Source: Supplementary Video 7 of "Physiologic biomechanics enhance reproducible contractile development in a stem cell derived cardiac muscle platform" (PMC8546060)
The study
The authors grow purified cardiomyocytes made from human pluripotent stem cells on soft silicone (PDMS, 8 kPa) stamped with fibronectin rectangles of 7:1 aspect ratio. The cells attach to the fibronectin and not to the bare silicone between. They compare rectangles sized for one cell with rectangles about eight times larger that hold a small group of cells, and film spontaneous beating.

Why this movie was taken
It shows the single-cell-sized patterns, otherwise prepared as for the larger ones, as a comparison. Cells were passed through a filter before seeding. It is a large field of live cells through a 10X objective, in transmitted light with no fluorescent marker; one panel, greyscale. No drug treatment is mentioned, and the exact cell line is not stated. Two black rectangles were drawn by the authors; the text available does not say what they mark. No clock or scale bar is visible, and the frame interval is not stated.

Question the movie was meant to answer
How do cells occupy single-cell-sized patterns, and which of them contract, and in what direction?

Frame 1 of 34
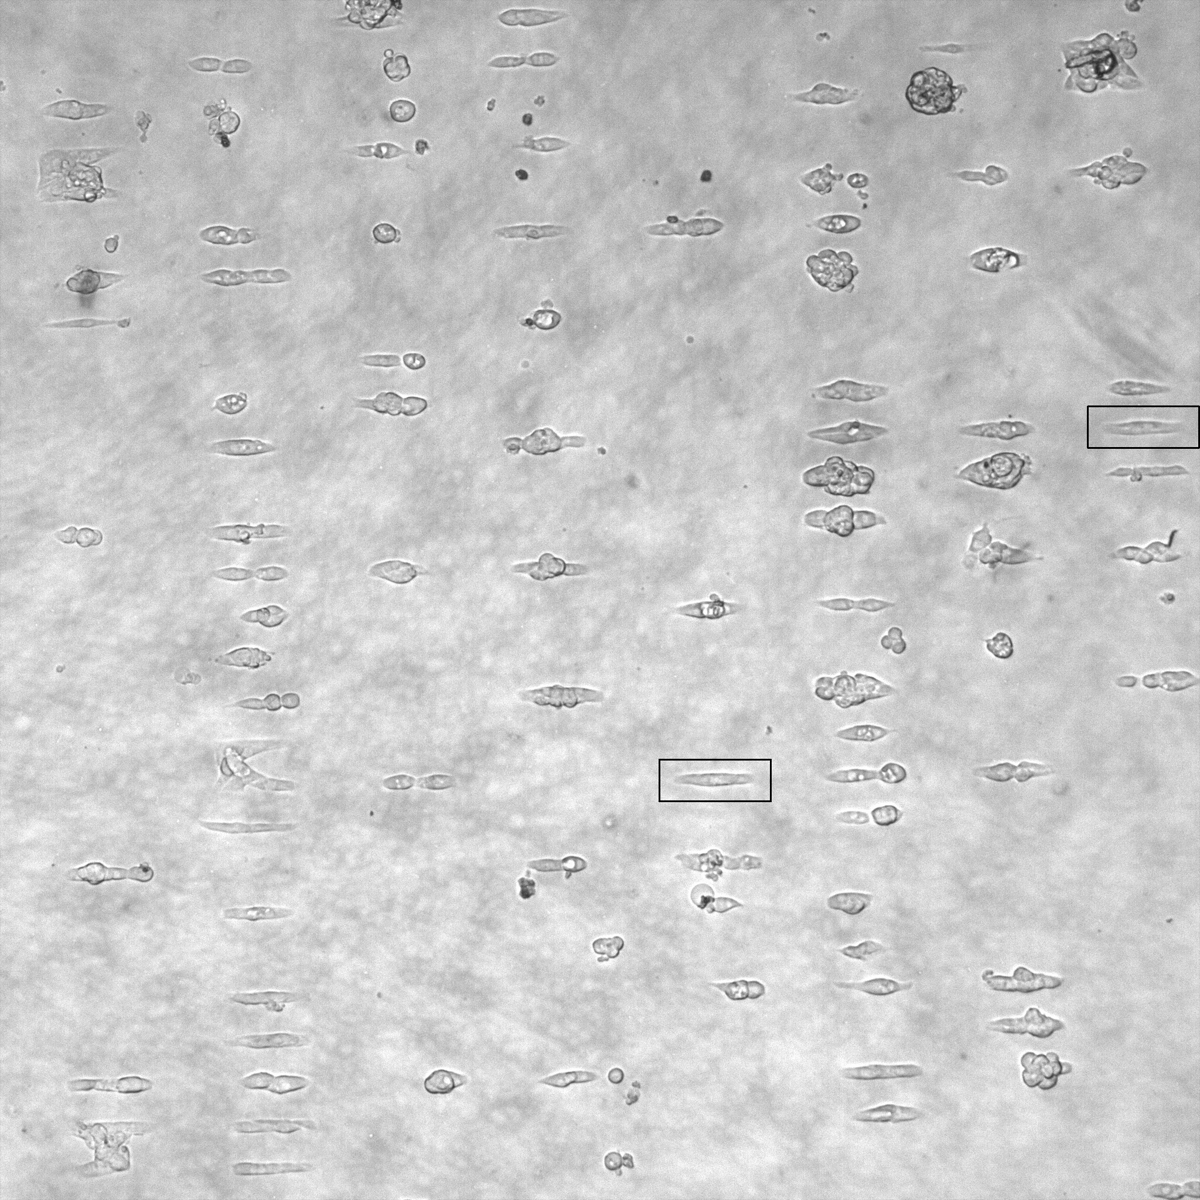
Cardiomyocytes derived from human pluripotent stem cells have settled on fibronectin islands stamped on silicone about as soft as heart muscle. Integrins hold each cell to its island, while the bare silicone gives it no foothold. In other work, cardiomyocytes confined to 7:1 rectangles align their myofibrils with the long axis. A spontaneous action potential then lets calcium in, further calcium leaves the sarcoplasmic reticulum, and the sarcomeres shorten the cell along that axis. The movie tests how often one island yields one elongated cell, and whether that cell beats lengthwise.

Occupancy is already uneven. Some islands carry a single slender, tapered cell spread along nearly the full length, including the one in each drawn box, which were probably chosen as well-formed single cells. Many others hold two cells end to end, meeting at a narrow waist, or a spread cell with a rounded neighbour. Several hold grape-like clumps, so filtering did not leave only single cells, or cells regrouped after seeding. Rounded cells have spread poorly or may be dying, and many islands are apparently empty. A few groups bridge neighbouring islands. All spread cells share one orientation, but a single frame cannot show which contract; myofibrils are not resolved here.

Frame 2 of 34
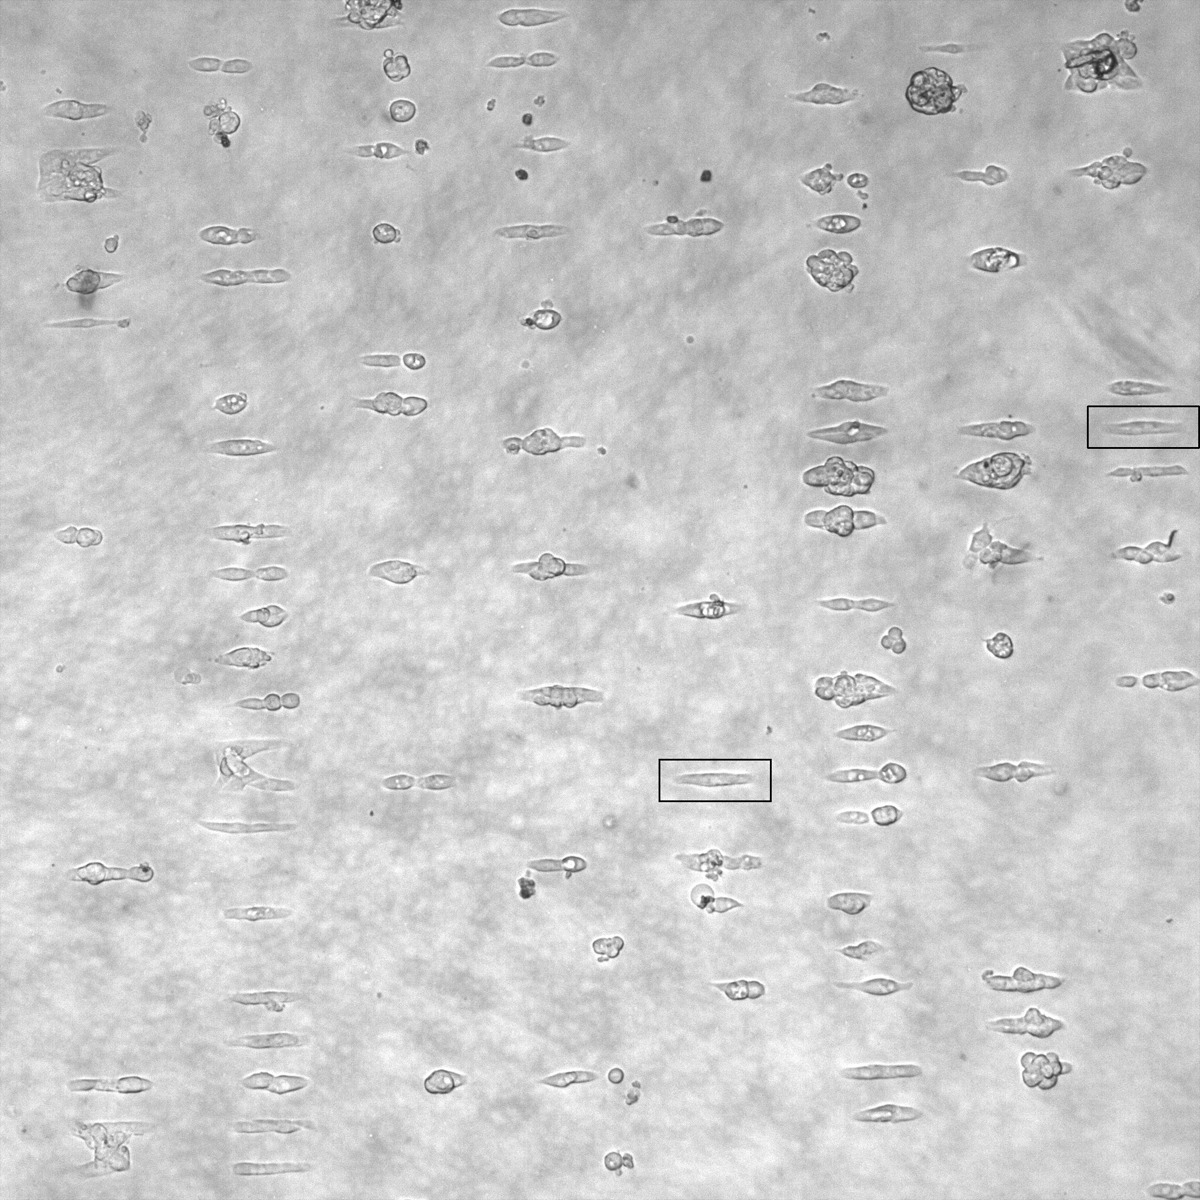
The cardiomyocytes are already beating, and different islands are caught at different phases of the cycle. The group that bridges two islands below the left edge of the field's middle relaxes over this step, as does the spread cell with bright inclusions above the central box. The irregular group just below the other boxed cell begins to contract. The tapered cell beside the pale balloon stays shortened. The boxed cells are near their resting length.

Relaxation here means that calcium is being pumped back into the sarcoplasmic reticulum and out of the cell, so the cross-bridges let go and the stretched silicone and cytoskeleton pull the cell back out. The movements are only a few per cent of cell length, so they are easy to miss at this magnification. They are confined to cells, while the shading outside only flickers. Opposite changes on separate islands fit independent pacing: cells without contact have no gap junctions to pass current between them. No cell spreads, detaches or changes island.

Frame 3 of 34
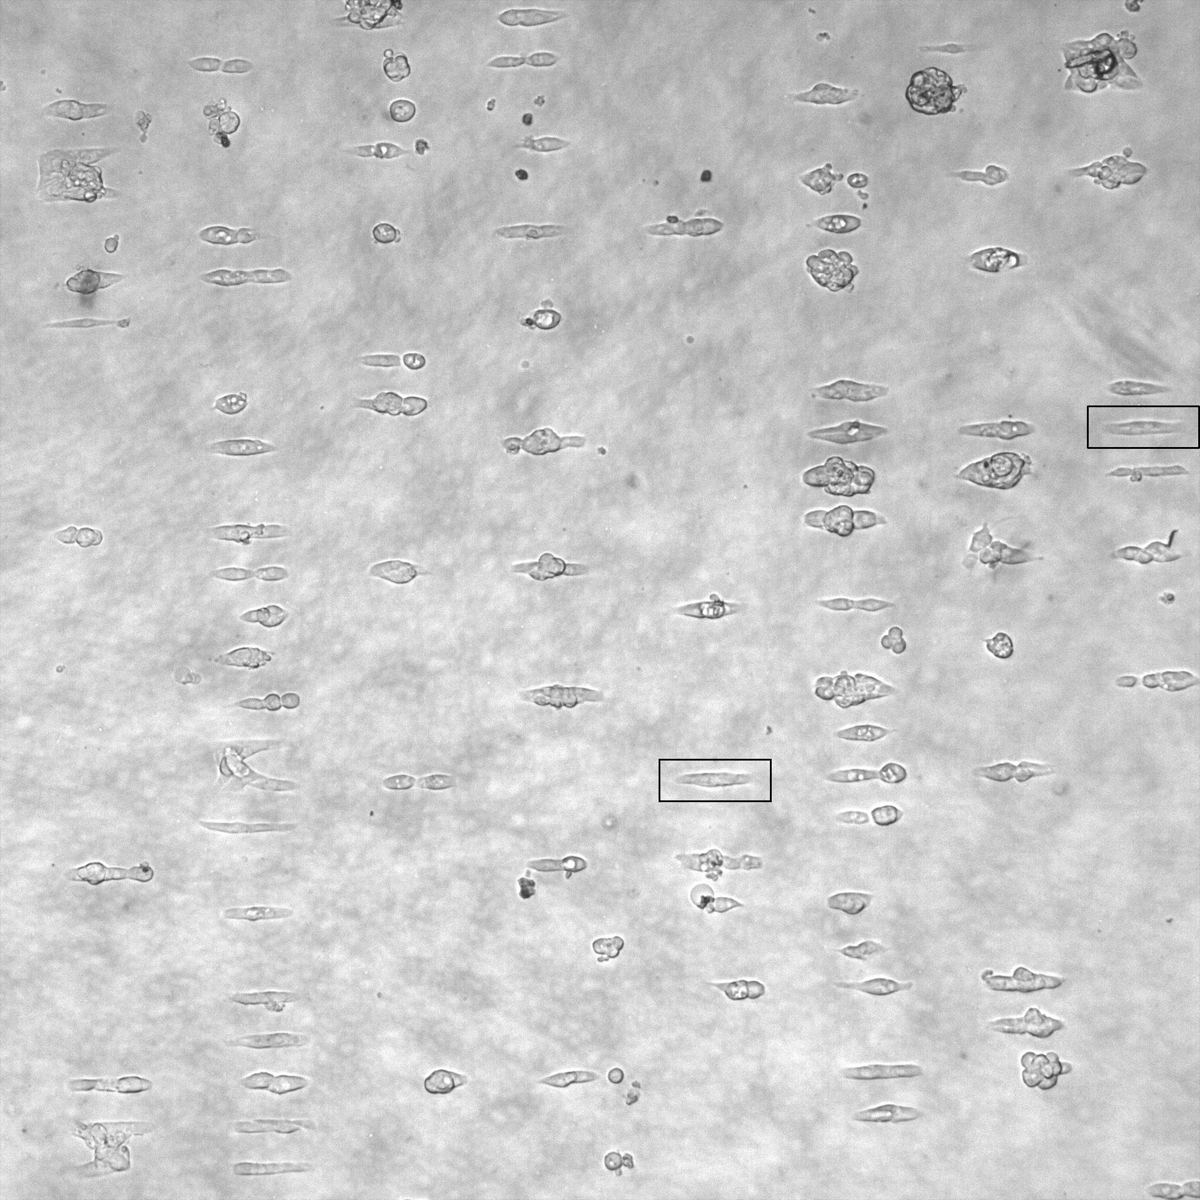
The cardiomyocyte in the central box twitches. Both tips draw inward together, shortening it by roughly 2%, and its middle widens by about 3%. This is lengthwise contraction with the sideways bulge expected of a cell that keeps its volume, which fits sarcomeres pulling along the island. The other boxed cell stays at rest, so the two are not firing together.

Elsewhere islands are in other phases. A spread cell and two clump-bearing islands toward the right of the field are relaxing, so clumped cells also beat. The group bridging two islands has almost finished relaxing, yet its smooth, inward-curving free edge remains over the bare silicone. That shape suggests steady actomyosin tension between its anchors on fibronectin, with a calcium-triggered twitch added on top. It also shows how a clump can override the one-cell pattern and pull off the intended axis.

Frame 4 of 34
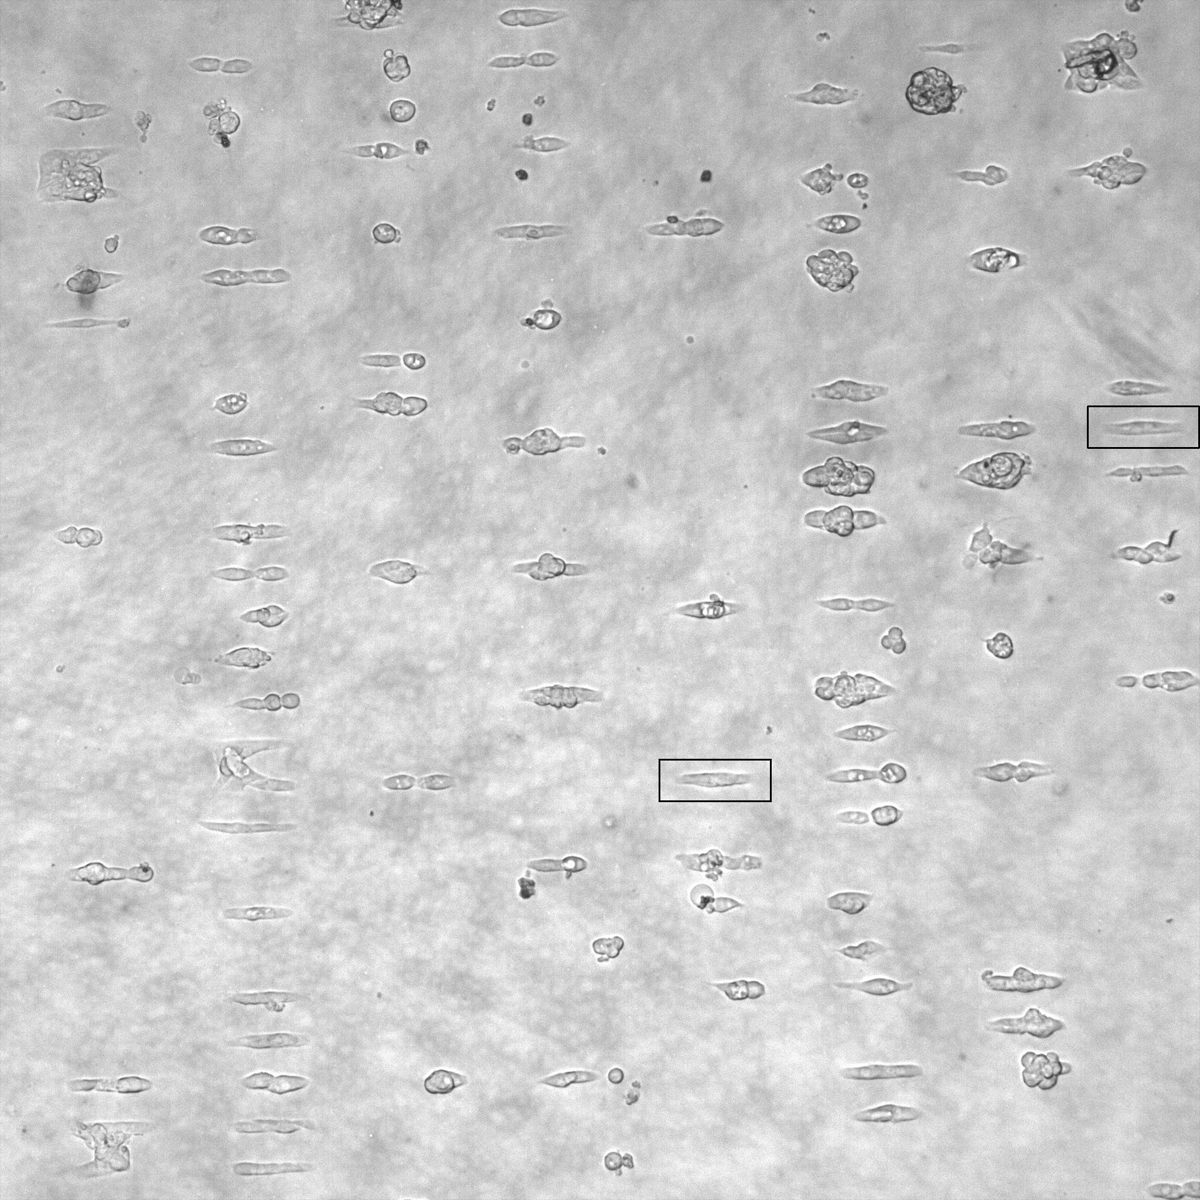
The cardiomyocyte in the central box is held near peak contraction, its tips still drawn in and its middle about 5% wider than at rest. The end-to-end pair on the island to its left starts to shorten. The spread cell and the clumps that were relaxing toward the right of the field continue to lengthen, while the other boxed cell remains at rest. Each island is therefore following its own cycle.

The tips are the informative place to look. A spread cell grips fibronectin most strongly near its ends, and 8 kPa silicone is soft enough to yield, so shortening sarcomeres can draw the tips inward. The long, thin cell below the bridging group offers a contrast: it is well spread and elongated, but its tips and interior stay still. It could be quiescent, between beats, too weak to move the substrate, or a non-muscle cell left after purification. A good shape alone does not identify a working cardiomyocyte.

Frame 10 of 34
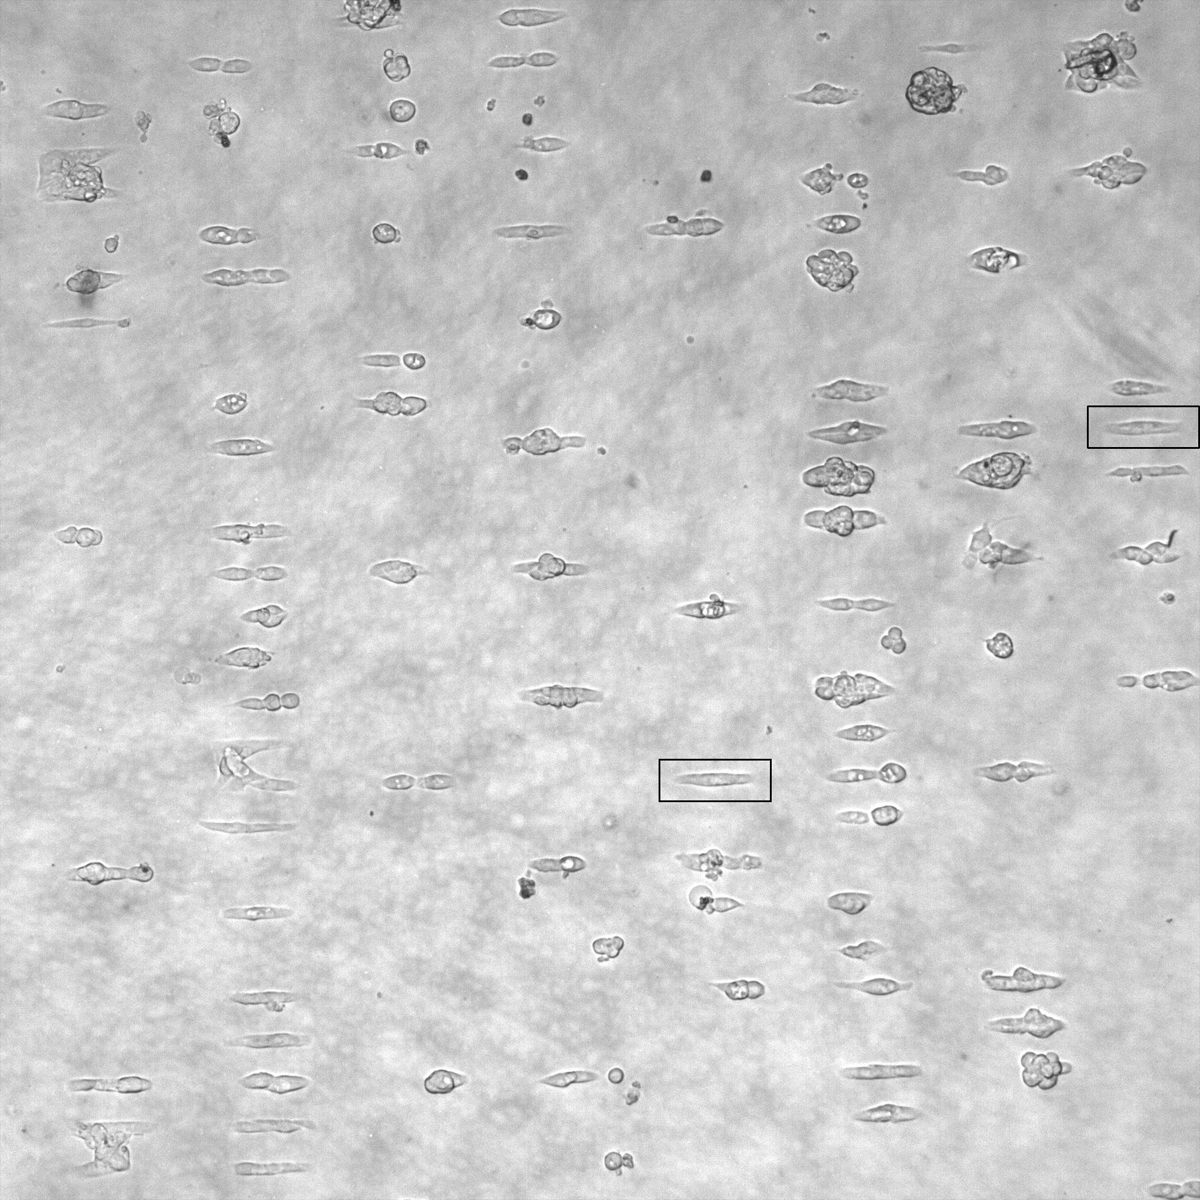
The cardiomyocytes complete several independent beats over this longer interval. The central boxed cell relaxes to full length by about frame 8, so shortening that developed within one or two frames takes longer to reverse. The pair to its left contracts around frames 5 to 7 and relaxes, its two halves shortening together. Near the end of the interval the cell with one large, clear inclusion, below and to the left of the central box, contracts strongly: its inclusion-bearing end slides toward the other by about 3% of its length. The other boxed cell is also starting its twitch.

A fast rise and slower recovery fit the usual sequence, in which calcium is released quickly and reuptake and cross-bridge detachment follow more slowly. Synchrony within the pair fits current passing through gap junctions where the cells meet, although mechanical tugging could contribute. The thin cell below the bridging group still does not move. Waists, clumps and rounded cells keep their places, so attachment is settled while contraction goes on.

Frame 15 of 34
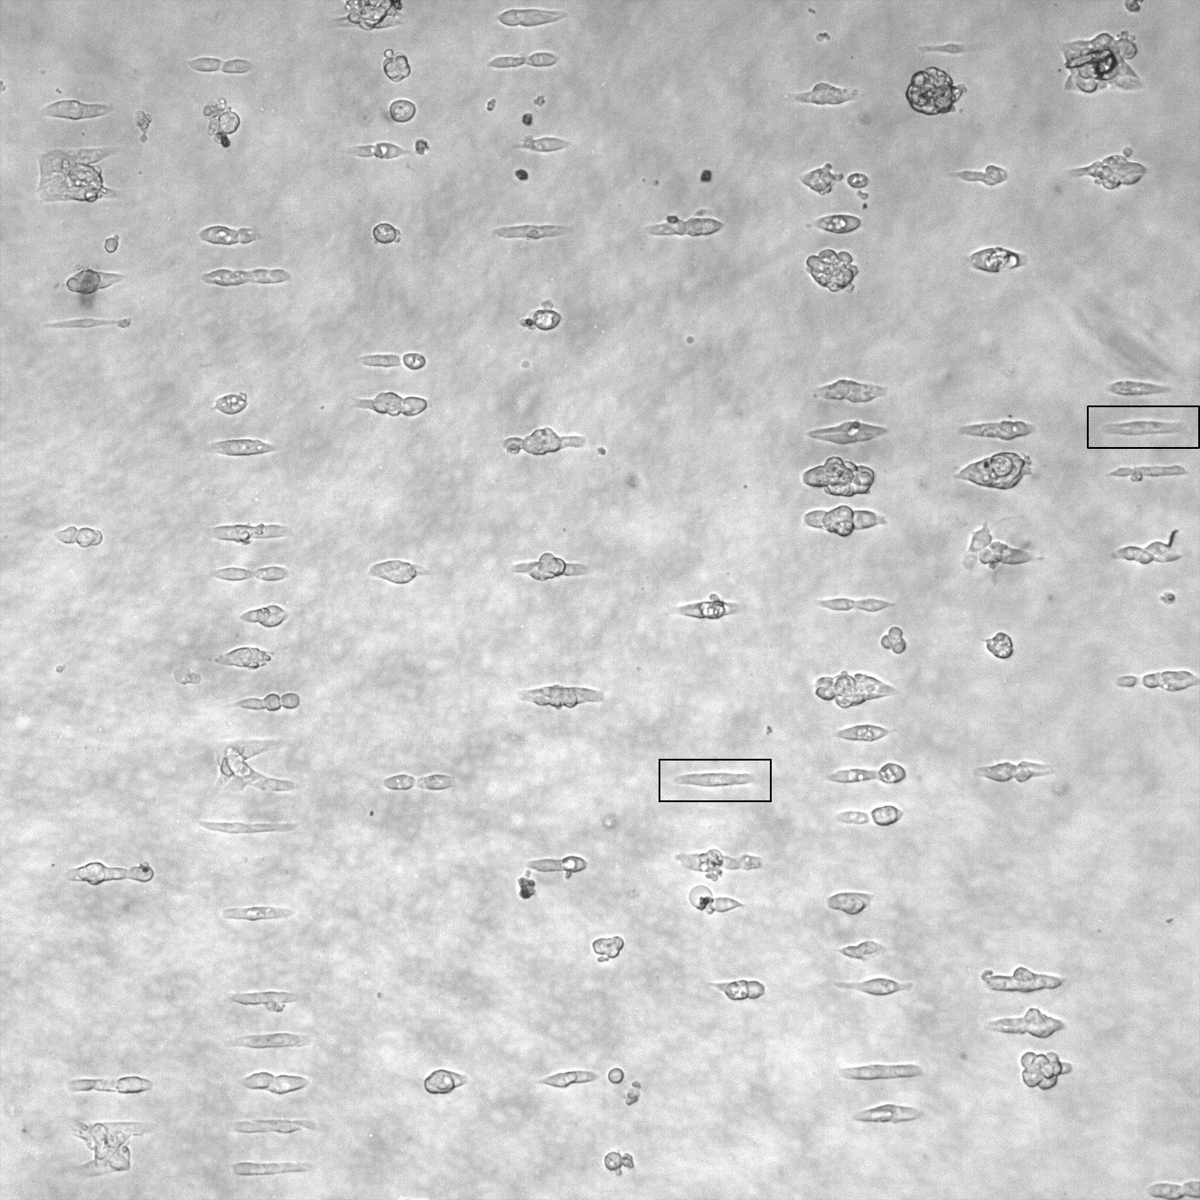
The cardiomyocyte in the box near the edge of the field makes its own twitch, peaking at about frames 11 to 12 and relaxed by frames 14 to 15, while the central boxed cell stays at rest. It shortens by about 1% and widens slightly, a weaker lengthwise beat than the central cell's. The cell with the large inclusion relaxes, and a spread cell in the column to the left of the edge-side box draws in both tips by more than 2%.

Groups beat too. The multicellular clump near the upper corner contracts and recovers within this interval. The bridging group above the thin cell contracts again, pulling its curved edge inward, so its steady tension and its twitch act on the same anchors.

Stem-cell-derived cardiomyocytes often pace themselves, because a funny current slowly depolarises them while the stabilising potassium current IK1 is weak [PMC8235371]. More than a third of the beating islands happen to be contracted together near frames 13 to 16, but neighbouring islands are no more alike than distant ones, so this is probably chance overlap rather than a shared rhythm.

